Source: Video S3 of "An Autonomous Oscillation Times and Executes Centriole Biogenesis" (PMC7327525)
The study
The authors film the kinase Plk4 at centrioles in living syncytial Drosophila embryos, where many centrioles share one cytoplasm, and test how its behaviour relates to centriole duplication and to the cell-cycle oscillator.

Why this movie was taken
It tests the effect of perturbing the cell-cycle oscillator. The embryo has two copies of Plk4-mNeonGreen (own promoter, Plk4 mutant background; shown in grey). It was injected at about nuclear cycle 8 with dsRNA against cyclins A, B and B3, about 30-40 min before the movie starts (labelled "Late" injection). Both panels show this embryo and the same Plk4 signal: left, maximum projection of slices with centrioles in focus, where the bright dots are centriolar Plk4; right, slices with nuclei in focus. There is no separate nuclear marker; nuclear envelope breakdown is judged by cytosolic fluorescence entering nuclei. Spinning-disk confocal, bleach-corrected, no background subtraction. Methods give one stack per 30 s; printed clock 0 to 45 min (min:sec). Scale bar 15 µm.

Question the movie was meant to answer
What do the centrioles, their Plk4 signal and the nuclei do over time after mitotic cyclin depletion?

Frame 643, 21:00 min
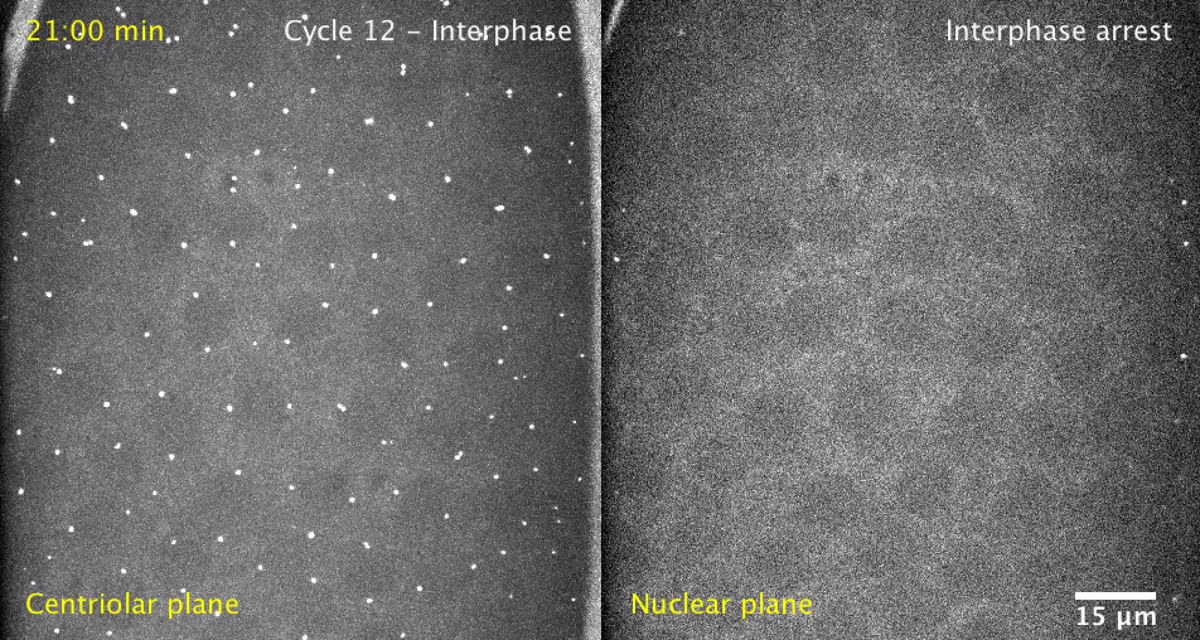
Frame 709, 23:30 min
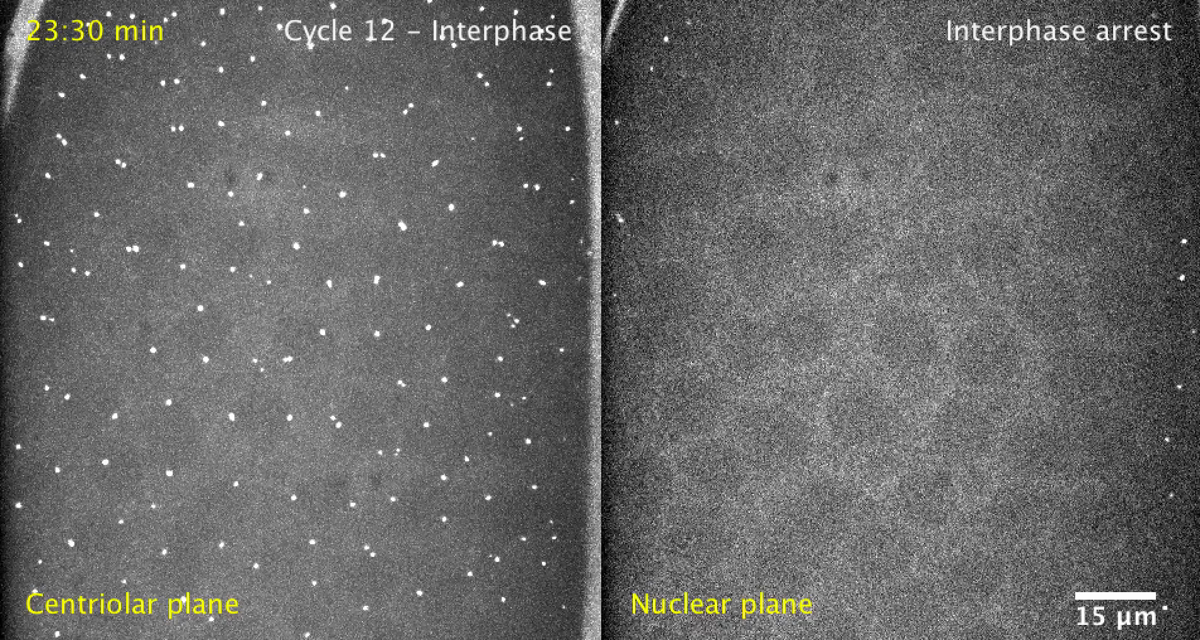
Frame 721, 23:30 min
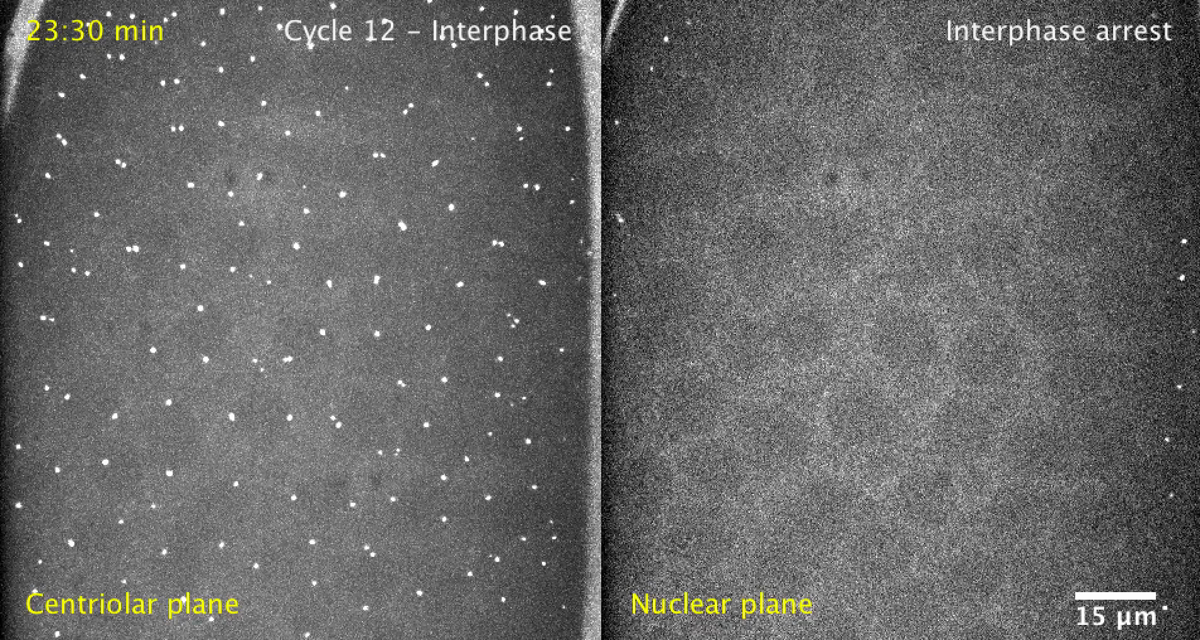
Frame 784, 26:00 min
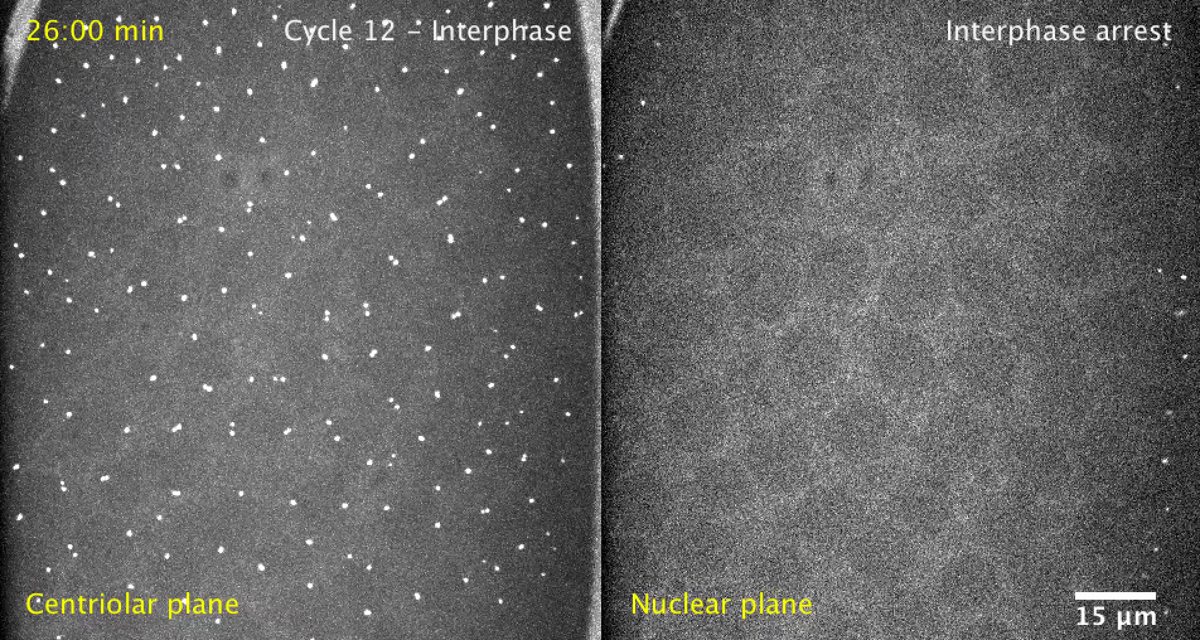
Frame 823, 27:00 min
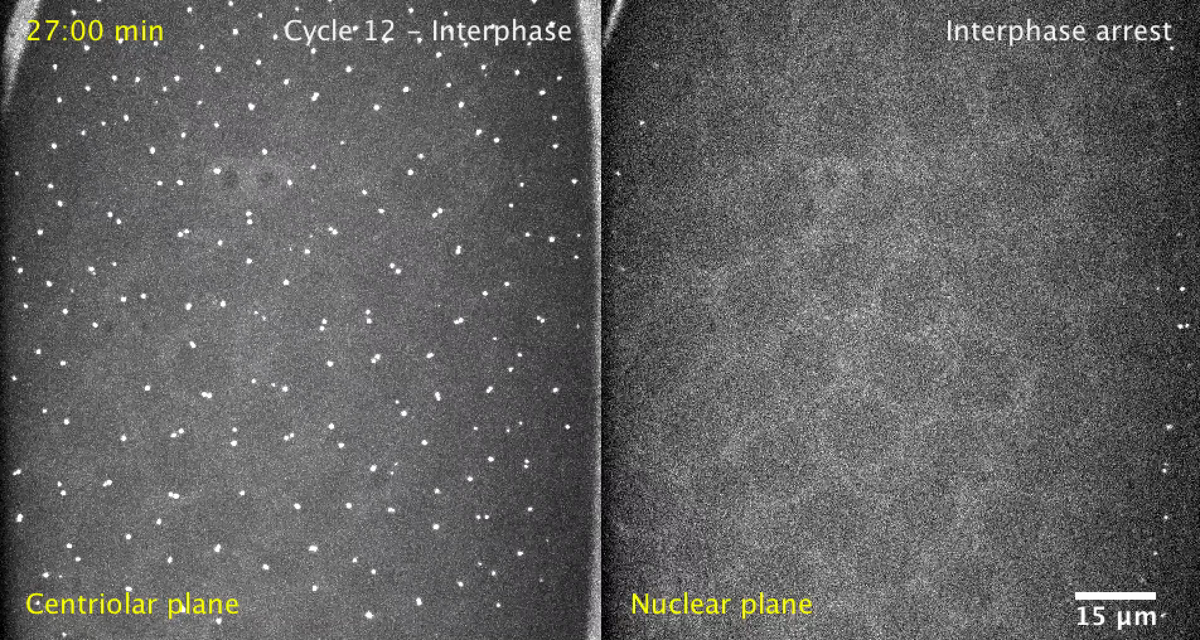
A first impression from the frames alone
Neighbouring centrioles separate minutes apart, unlike the nearly synchronous last mitosis. Seen: in the last mitosis nearly all poles become pairs in about 90 s, but in the arrest singles, tight pairs and wide pairs coexist as neighbours for about 9 min. Inference: Cdk1-cyclin may normally synchronise local centriole clocks, and without it differences in daughter maturity or Plk4 load become visible.

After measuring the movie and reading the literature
Without mitotic cyclins, neighbouring centrioles split out of step
In one fly embryo held before mitosis by removing mitotic cyclins, 64 of 75 tracked centrosomes split over about 18 minutes instead of the roughly 2 minutes seen in the mitosis before, with no sign that near neighbours split together; the authors already report this loss of synchrony.

Three tests that the full interpretation needs cannot be run here: three-dimensional tracking, a centriole-age marker, and a measure of cyclin activity. A fourth, sister coupling, was run and is inconclusive.

In fly syncytial embryos centrosomes normally divide together as mitosis ends. In this embryo, depleted of mitotic cyclins, nuclei stay in interphase but centrosomes split once more, and this round is ragged. After reducing the padded file to 91 real time points, I followed 75 of 77 central centrosomes from 17 min to at least 35 min. Sixty-four split, median 26 min, SD 4.3 min, range 18.5 to 36.5 min; 11 showed no split. In the preceding mitosis, resolved poles rose from 8 of 39 to 37 of 40 in 1.5 min. Two of two mitoses in the one uninjected control took about 1.5 to 2 min. In the one early-injected arrested embryo, 14 detected splits scattered from 5.5 to 48 min.

Neighbours within 11 um differ as much as random pairs, though there is a weak trend along the image's vertical axis, with 15% of variance in a smooth fit. Twenty likely sister pairs gave an intraclass correlation of 0.23 (-0.42 to 0.60), which rules out only strong coupling. Hiding along the viewing axis is unlikely, because the same optics resolved mitotic pairs. Slow opening contributes: pairs take a median 5.5 min to reach 2.9 um, widening the mixture of tight and wide pairs without explaining the spread in first resolution.

What is seen is loss of synchrony in one late-injected and one early-injected embryo. That the cell-cycle engine normally imposes synchrony is inference, and is the authors' conclusion. That Plk4 load sets the order is not shown: flux before the round does not predict timing. A larger first pulse goes with later splitting (partial rho 0.36, p 0.004, 62 centrosomes), but only 9 of 20 sister pairs agree, pixels saturate, and tests were uncorrected. Daughter maturity is untested.

The source paper, the nearest I opened, already reports the finding. This movie's legend says the second round is more asynchronous; the text extends it to all late-injected embryos; Figure S8 analyses spread and clustering in early-injected embryos. Figures 5A and S2B plot means with one separation line; Figure 6 supports phase-locking in cycling embryos. What remains new is one embryo's split-time distribution, a small addition.

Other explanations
1. Slow pair opening rather than staggered release (very likely contributes; about 10% as main cause). For: arrested pairs need a median 5.5 min to reach 16 px (2.9 um) (81 pairs). Against: first-resolution times themselves have SD 4.3 min and many dots stay round for minutes. Untested: release below the resolution limit.
2. Pairs lying along z hide synchronous release (<5%). For: projection only, no z data; the reader's proposed 3D tracking cannot be done. Against: the same optics resolve 37 of 40 mitotic poles within 2.5 min.
3. Wave or injection gradient (about 10% as main cause). For: y-trend rho 0.37, p 0.003. Against: 15% of variance.
4. Tracking, drift, repeated-frame or display artefact (<3%). Drift is several px per step and centriole pixels saturate at 8 bits; the gallery shows the events directly. Saturation limits all intensity claims.
5. Plk4 load sets the order (about 15%). Flux at 17-18.5 min: rho -0.13, p 0.29. Trough flux: rho 0.06, p 0.62. First-pulse flux (5-10 min, 62 centrosomes): larger goes with LATER split, rho 0.32, p 0.012; 0.36, p 0.004 after position; but only 9 of 20 sister pairs agree in direction (rho 0.32, p 0.17), and no correction for multiple tests.
6. Residual cell-cycle oscillations (about 15%): raised by the authors; not testable here.

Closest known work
Nearest: PMC7327525 (opened, the source): same movie, same asynchrony, same phase-locking interpretation. Left as new: only the per-centriole split-time distribution of one late-injected embryo and an inconclusive sister test.
PMC7608951 (opened, passages): cyclin RNAi arrest with continuing centrosome cycles, about eight centrosomes per nucleus; passages read do not address synchrony.
PMC4046630 (opened, passages): old and new centrosomes differ in Asl at separation, a possible maturity difference; cycling embryos, no arrest timing.
McCleland and O'Farrell 2008 (PMC2698964 per a reference list; not opened): first uncoupling by mitotic cyclin RNAi, as described by the source.
PMC9210305 (abstract only): centrocortin and centrosome separation kinetics in cycling embryos.

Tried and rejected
Whole-movie tracking failed in mitosis, so mitotic timing uses resolved fractions. Neighbour contagion: not found. Strong sister coupling (r about 0.7 or more): not found with power 0.97; moderate coupling not excluded, so my earlier wording that likely sisters are unrelated is withdrawn. Plk4 flux just before the round as predictor: not found (two tests). Brighter sister splitting later: 9 of 20, not found. The 11 without a seen split are not called sterile, since missed parent matching could explain some. Old versus new mother cannot be tested without an age marker; 3D tracking cannot be done from projections.

